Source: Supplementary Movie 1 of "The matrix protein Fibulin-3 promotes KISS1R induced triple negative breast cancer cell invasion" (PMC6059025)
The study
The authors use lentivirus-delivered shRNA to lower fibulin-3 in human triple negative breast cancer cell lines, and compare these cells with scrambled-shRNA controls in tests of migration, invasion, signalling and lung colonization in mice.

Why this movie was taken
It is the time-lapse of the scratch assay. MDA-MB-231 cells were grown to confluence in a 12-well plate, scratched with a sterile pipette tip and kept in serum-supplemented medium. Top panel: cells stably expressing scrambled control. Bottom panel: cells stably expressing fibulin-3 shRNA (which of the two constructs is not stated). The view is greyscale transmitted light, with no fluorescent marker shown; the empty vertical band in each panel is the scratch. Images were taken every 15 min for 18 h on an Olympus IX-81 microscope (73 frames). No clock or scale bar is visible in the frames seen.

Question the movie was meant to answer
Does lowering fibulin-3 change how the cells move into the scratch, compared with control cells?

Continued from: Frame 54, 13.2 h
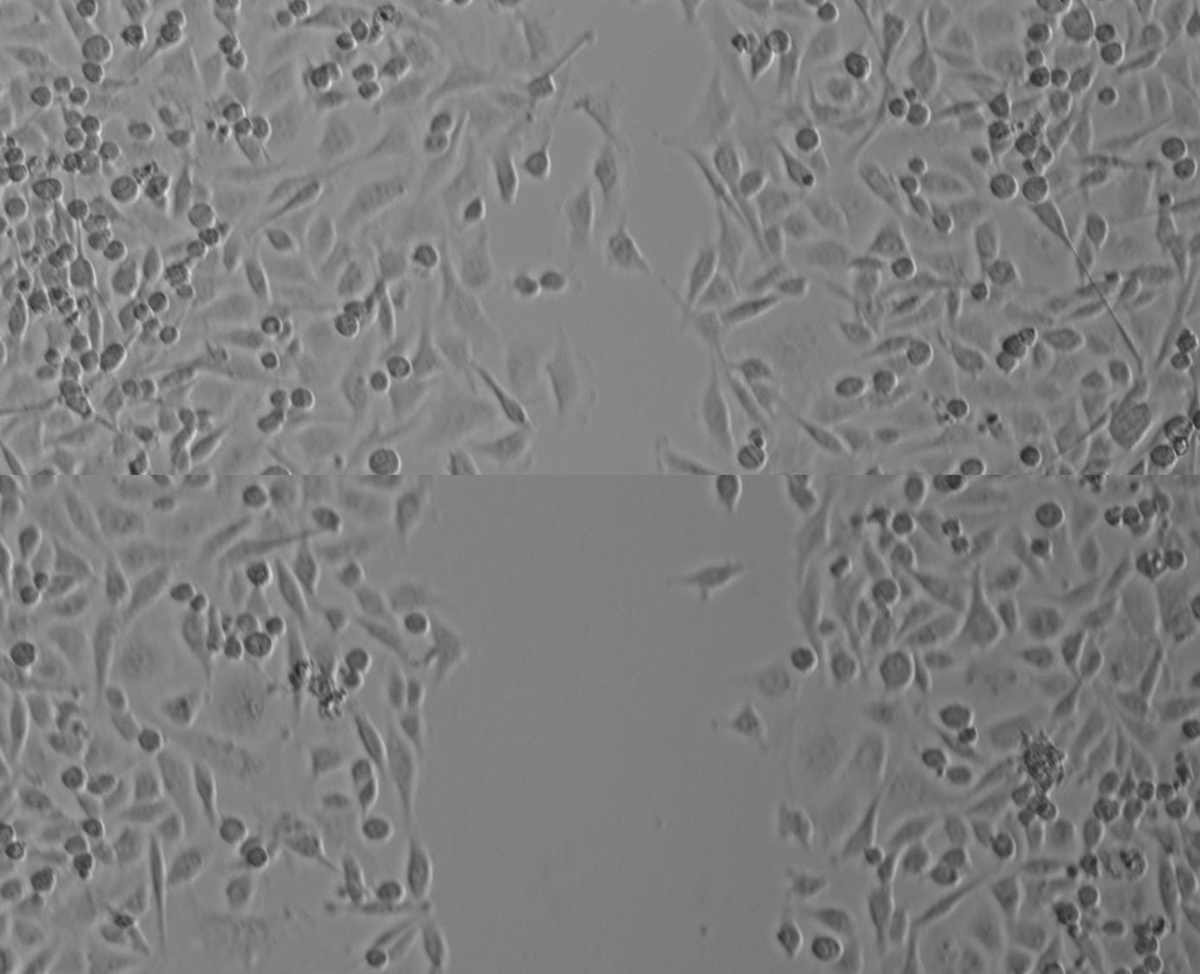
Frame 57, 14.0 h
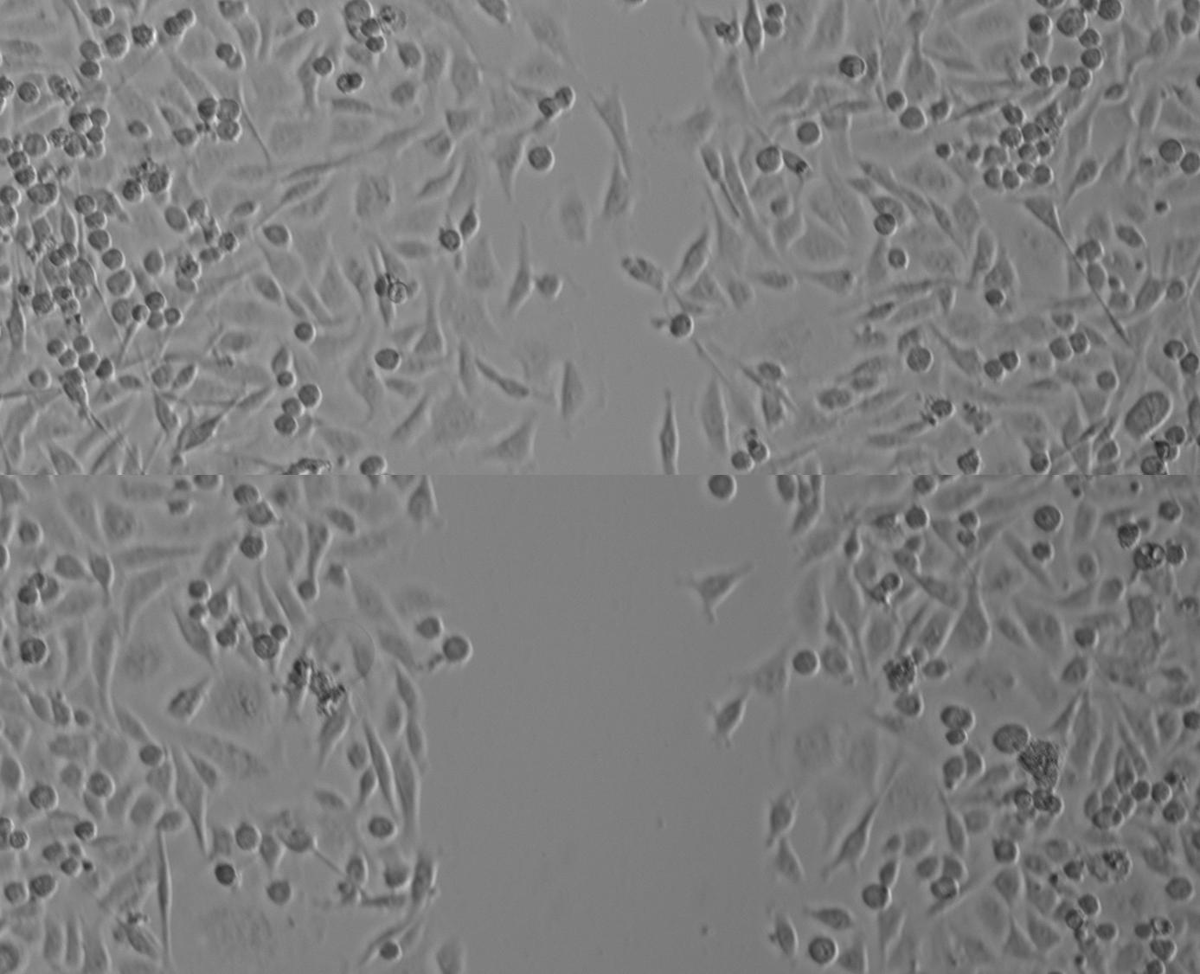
Control cells now face each other across a sliver of free substrate, but crowding has not stopped their cycle. Above the contact point, a tailed left-edge cell pulls in and rounds by 13.5 h, leaving a thin retraction fibre, then appears as two daughters at 14.0 h; another beside it is rounded by 13.8 h. The daughters born at 13.0 h have already begun elongating by 13.5 h, rebuilding the front. The left leader that had reached across shortens toward the right-edge cells and sits close to them as a compact oval, while the right-edge cell below it rounds. The crossing is therefore one cell pulling itself over, with open substrate left behind it, rather than cohesion of the two sheets. Lower on the right, the broad-process cell breaks away as a spindle, lying along the gap.

The knockdown's branched right leader draws into a spindle and moves inward, whereas the upper one broadens almost in place. The fan-shaped left-edge cell abruptly rounds by 14.0 h, perhaps for mitosis. A large round cell behind the right edge blebs within 15 minutes, probably apoptosis, as does a control cell. Death therefore still does not separate the populations; net advance does.

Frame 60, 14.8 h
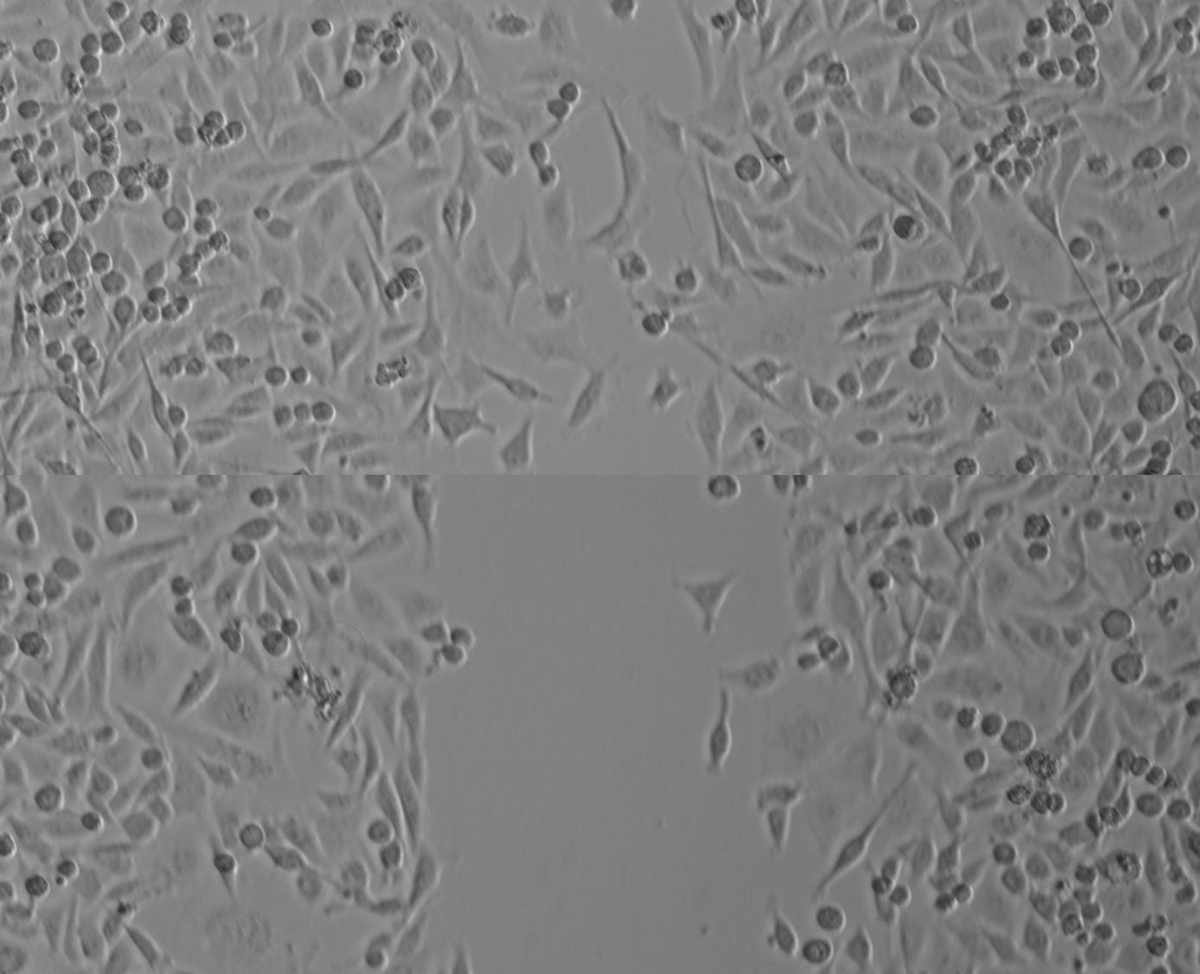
Cells at both wound edges complete mitosis, so part of each front pauses while migration continues around it. In the control, the round cell near the left edge yields two daughters by 14.8 h, while the pair born at 14.0 h above it is still round. In the knockdown, the former fan-shaped cell also divides by 14.8 h, confirming mitosis, and a round right-edge cell becomes a small cluster by 14.5 h, probably after division. Knockdown cells are therefore not arrested, although single divisions cannot show whether the two populations cycle at the same rate.

Control leaders almost meet. A long crescent, possibly two cells end to end, spreads a lamella at its lower tip, and a lower left cell tilts into the gap. Around the earlier contact, cells stay rounded or compact, and the lower right spindle shortens, so closure there is not yet stable. A round control cell farther back blebs by 14.5 h, probably apoptosis.

One knockdown cell on the right does pull clear of the edge, but the branched leader realigns along the gap and the upper one shifts only slightly. Motility persists, with little net advance.

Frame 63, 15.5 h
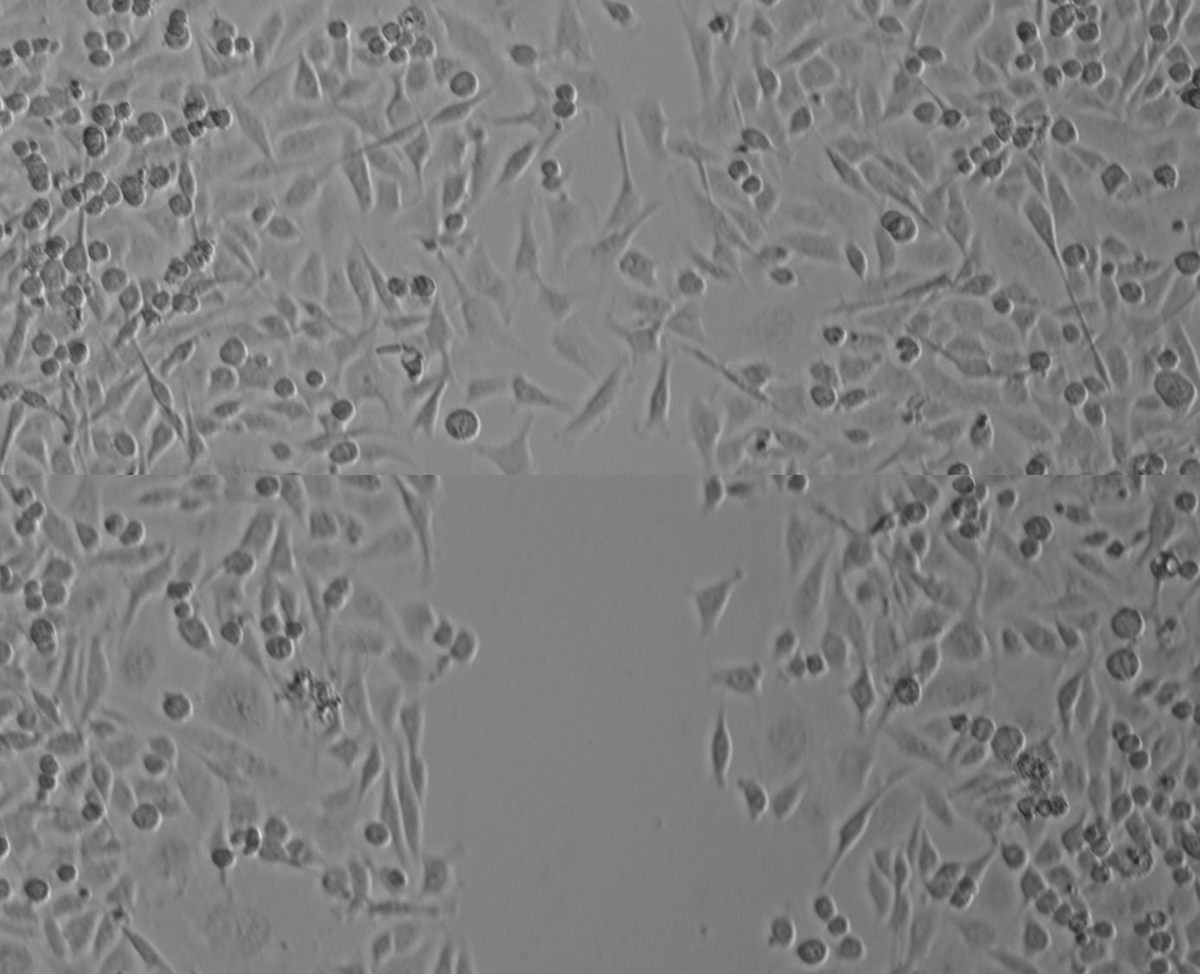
Control cells strengthen their loose contact across the wound as rounded cells spread again. By 15.2 h a rounded cell near the earlier meeting point has become flat and branched, its processes reaching neighbours on both sides, while the compact cell below it stretches into a spindle. The crescent shortens and fans out at its lower end. Rebuilt integrin adhesions and renewed protrusion probably underlie this, though whether the cells adhere to one another cannot be seen. A round cell near the right edge divides by 15.0 h, and a polygonal left-edge cell becomes large and round, probably entering mitosis. The daughters near the upper left edge have yet to respread.

Knockdown cells also divide, with two daughters replacing a round lower right-edge cell by 15.2 h, but their front gains little. The upper leader retracts its forward process, and the spindle below still lies along the gap. One of two overlapping cells lower down separates and moves slightly inward. Active cells without net advance still favour poor productive migration over lack of division.

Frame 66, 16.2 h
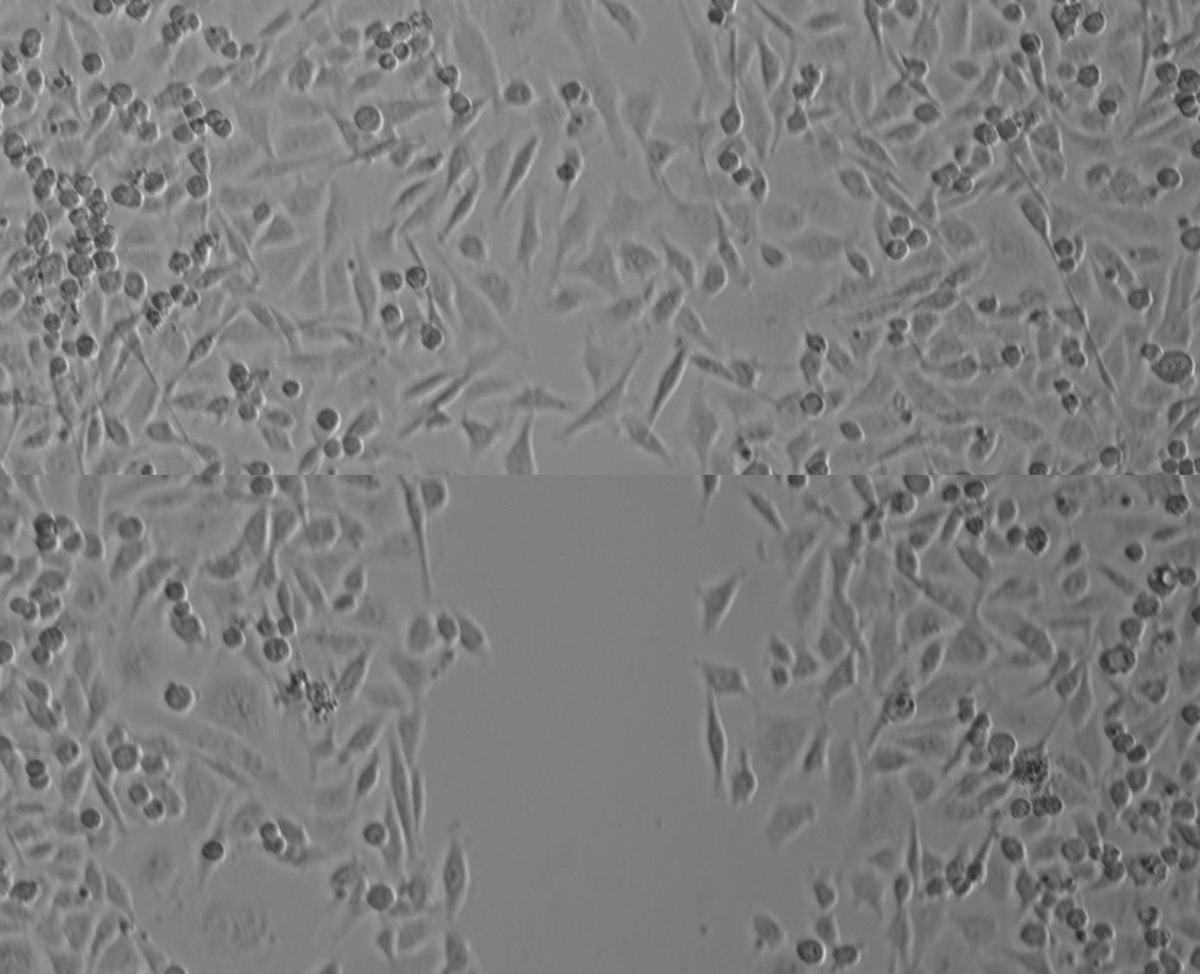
Control cells are joining into a populated bridge across the middle of the wound, while cell-free patches remain above and below it. The branched cell and the round one beside it give way to a loose group of compact and spindle-shaped cells, and a triangular left cell spreads beside them. Closure is therefore probably the sum of many small respreading and crawling steps. The large round left-edge cell was in mitosis: it has two round daughters by 15.8 h, and spindles lie in their place by 16.2 h, so adhesion is rebuilt within about half an hour. The daughters near the upper left edge remain compact.

Knockdown cells still lose what they extend. On the right, a long spindle reaching toward the gap pulls back by 15.8 h and becomes an oval beside its old rear, suggesting its front adhesions failed. The leader barely shifts, and the spindle below still lies along the gap. On the left, a compact cell elongates parallel to the edge. One lower-right cell spreads slightly inward, so motility persists.

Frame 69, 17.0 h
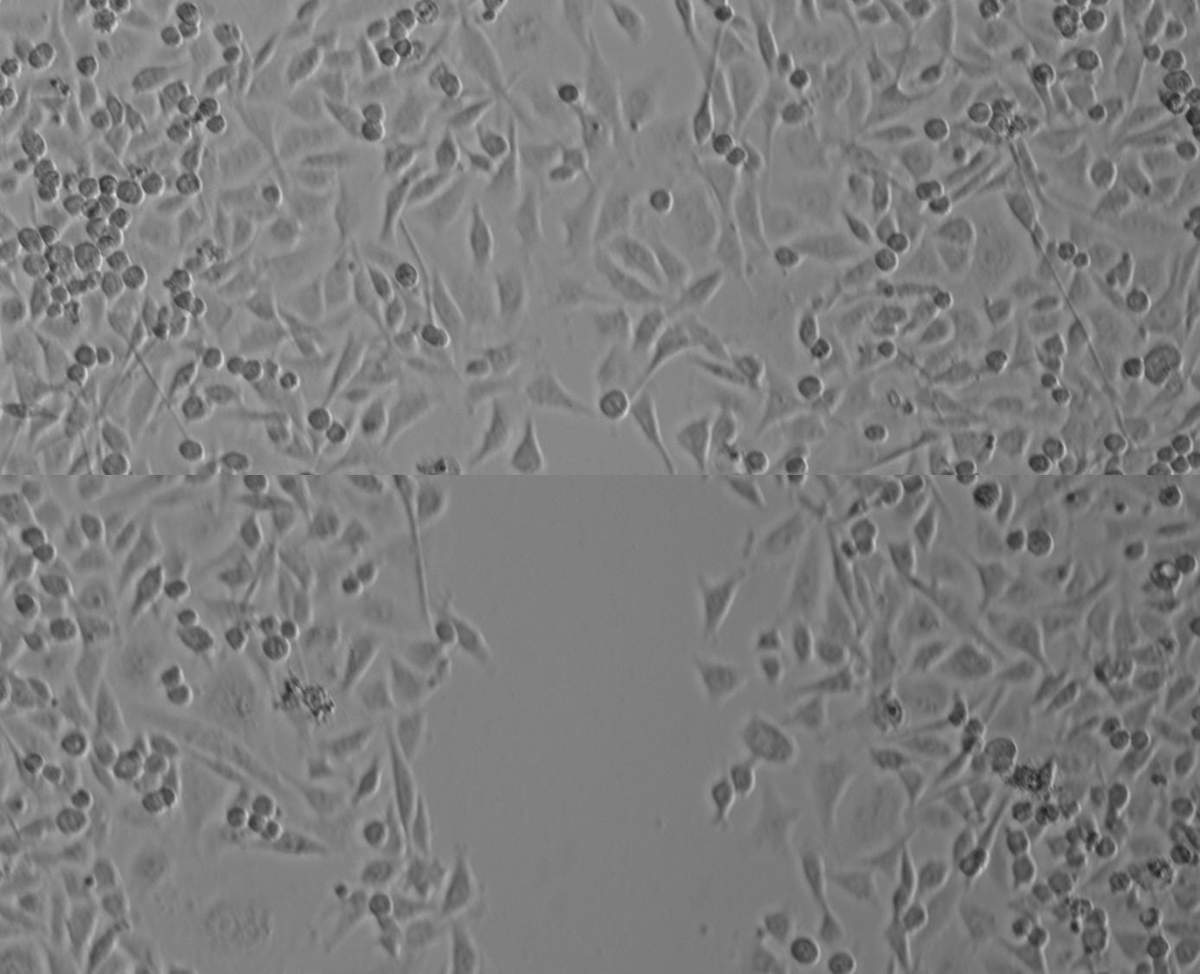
Control cells are turning the bridge into a more continuous population, but cells inside it still let go and round up. A long spindle spanning the lower part of the gap shortens into an oval by 16.5 h and is round by 16.8 h, probably entering mitosis, so closure around it pauses although neighbouring processes appear to reach it. A nearby cell is round only at 16.8 h and no longer at 17.0 h, so that looks like transient rounding, and another rounds higher up. The large round cell behind the left edge has divided by 16.5 h, and two compact cells below it respread by 16.8 h. A cell-free patch remains at the bottom.

Knockdown cells keep changing shape around a still open gap. The right spindle shortens and slides along the edge, while a broad flat cell behind it draws into a thick oval, through lamella retraction or early mitotic rounding. On the left, a round cell divides by 16.8 h and one edge cell stretches slightly into the gap. Net advance remains the deficit.

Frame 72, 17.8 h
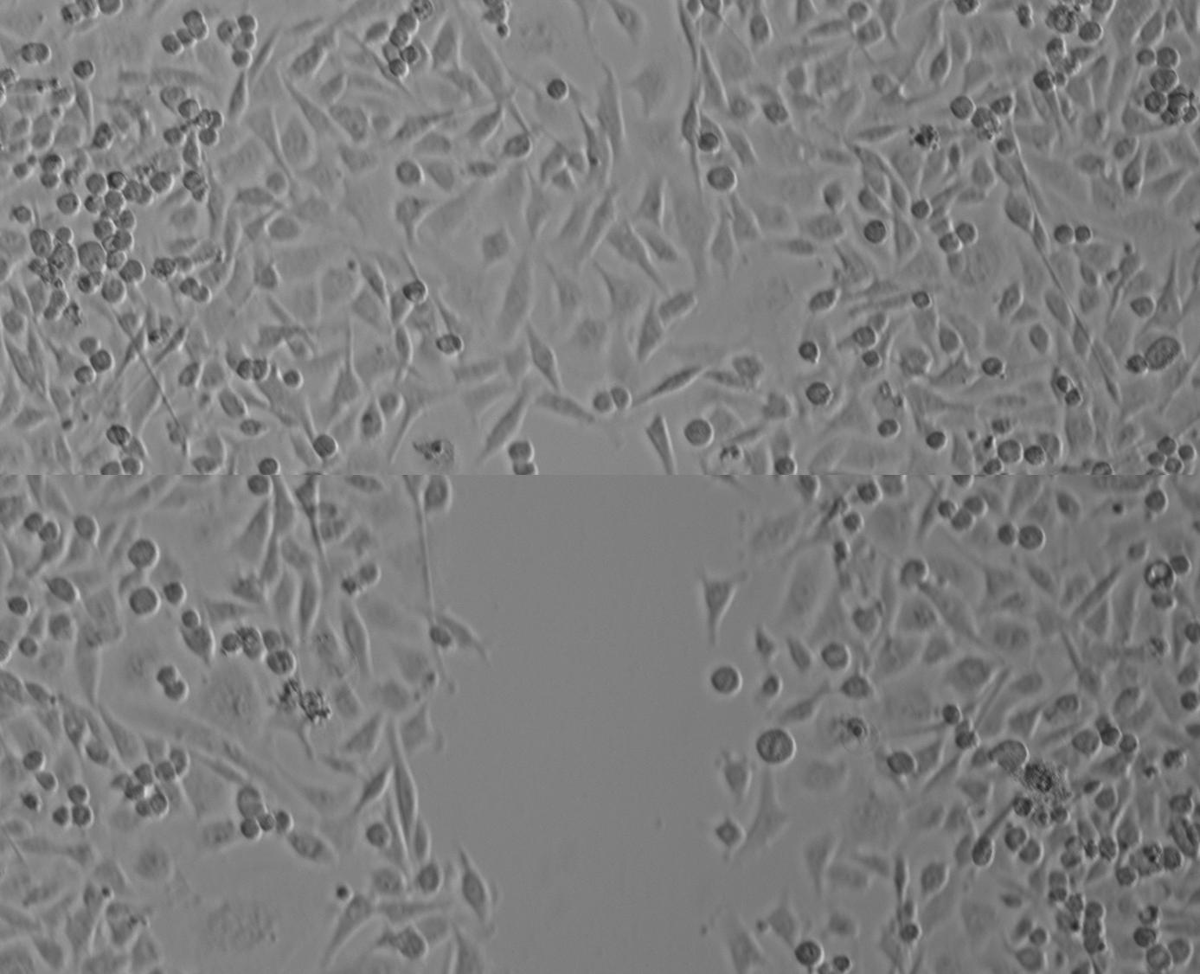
Control cells have now filled most of the wound with overlapping individuals, and dividing leaders are replacing themselves inside the closure. The round cell in the lower bridge has two daughters by 17.2 h, confirming mitosis. Below it, a triangular cell rounds by 17.2 h and becomes a pair by 17.8 h, a cycle of adhesion release and cytokinesis of about 45 minutes. A third rounds nearby and stays round, so the bottom patch remains open. The cell that had rounded higher up no longer is by 17.2 h. Another in the right sheet collapses into blebs, probably apoptosis.

In the knockdown, the thick oval rounds fully by 17.2 h, favouring mitotic entry over simple lamella retraction; a leading cell above it follows by 17.5 h. The small pair below separates along the edge, while one left spindle edges inward. The gap stays wide despite protrusion and division, so poor net migration best explains the deficit, but one field, with a sparser left sheet, cannot isolate fibulin-3's mechanism.

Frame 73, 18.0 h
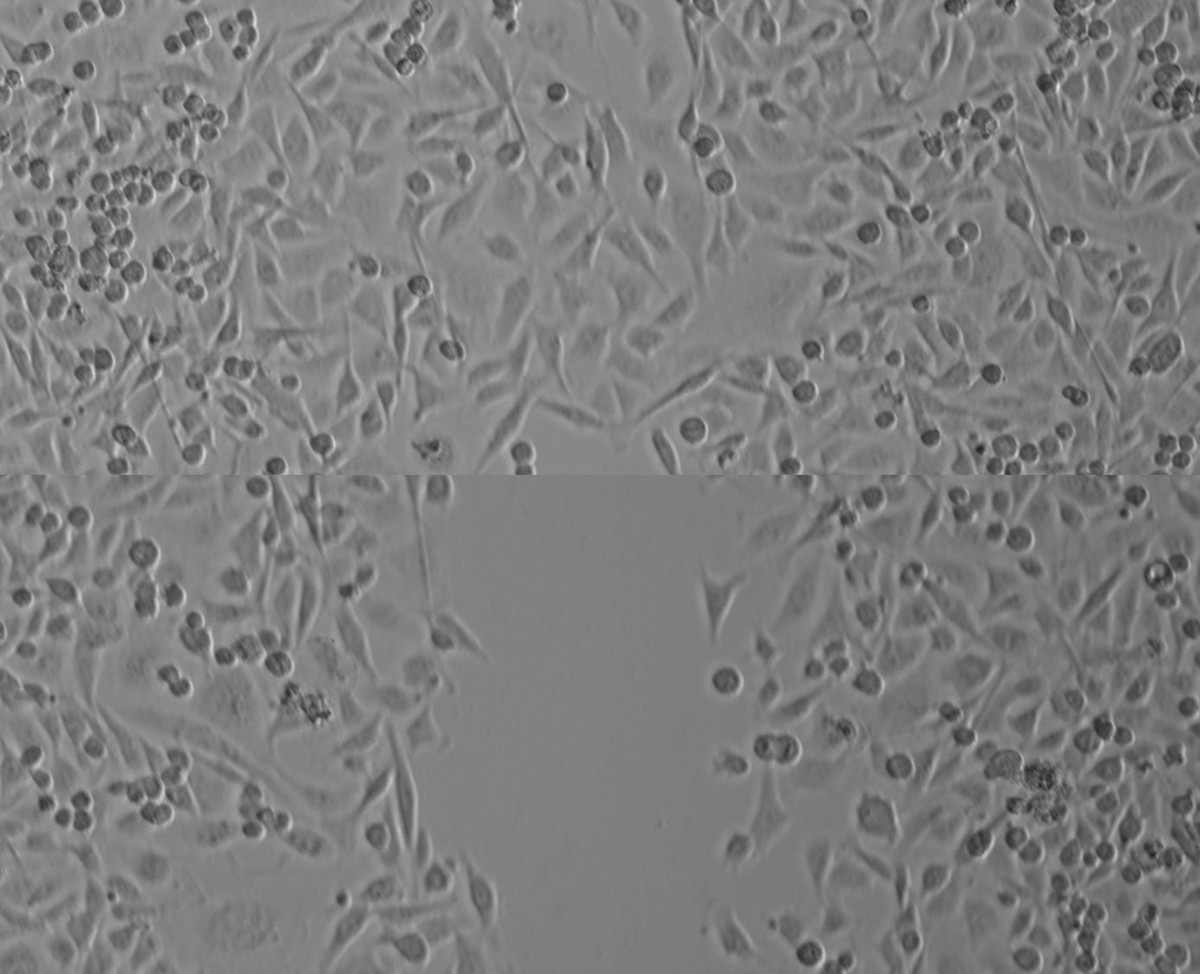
Dividing cells at both fronts now complete or recover from mitosis, while migration changes little in this last 15 minutes. In the control, the round pair in the lower bridge is gone and flat, pointed cells lie there instead, so the daughters have probably rebuilt adhesions within minutes. The round cell nearby and the pair at the bottom stay round, leaving that patch open.

In the knockdown, the large round right-edge cell splits into two, confirming that the thick oval was entering mitosis. A round cell deep in the left sheet also appears to divide, while the upper leader stays round and its neighbours do not advance.

After 18 h, control cells have almost closed the wound, whereas knockdown cells leave a wide gap despite protruding and dividing. Lower fibulin-3 is therefore associated with poorer net migration, probably through unstable adhesion or poor directional persistence. The movie cannot distinguish these, and one field per condition, a sparser left sheet and one unspecified shRNA limit the conclusion.

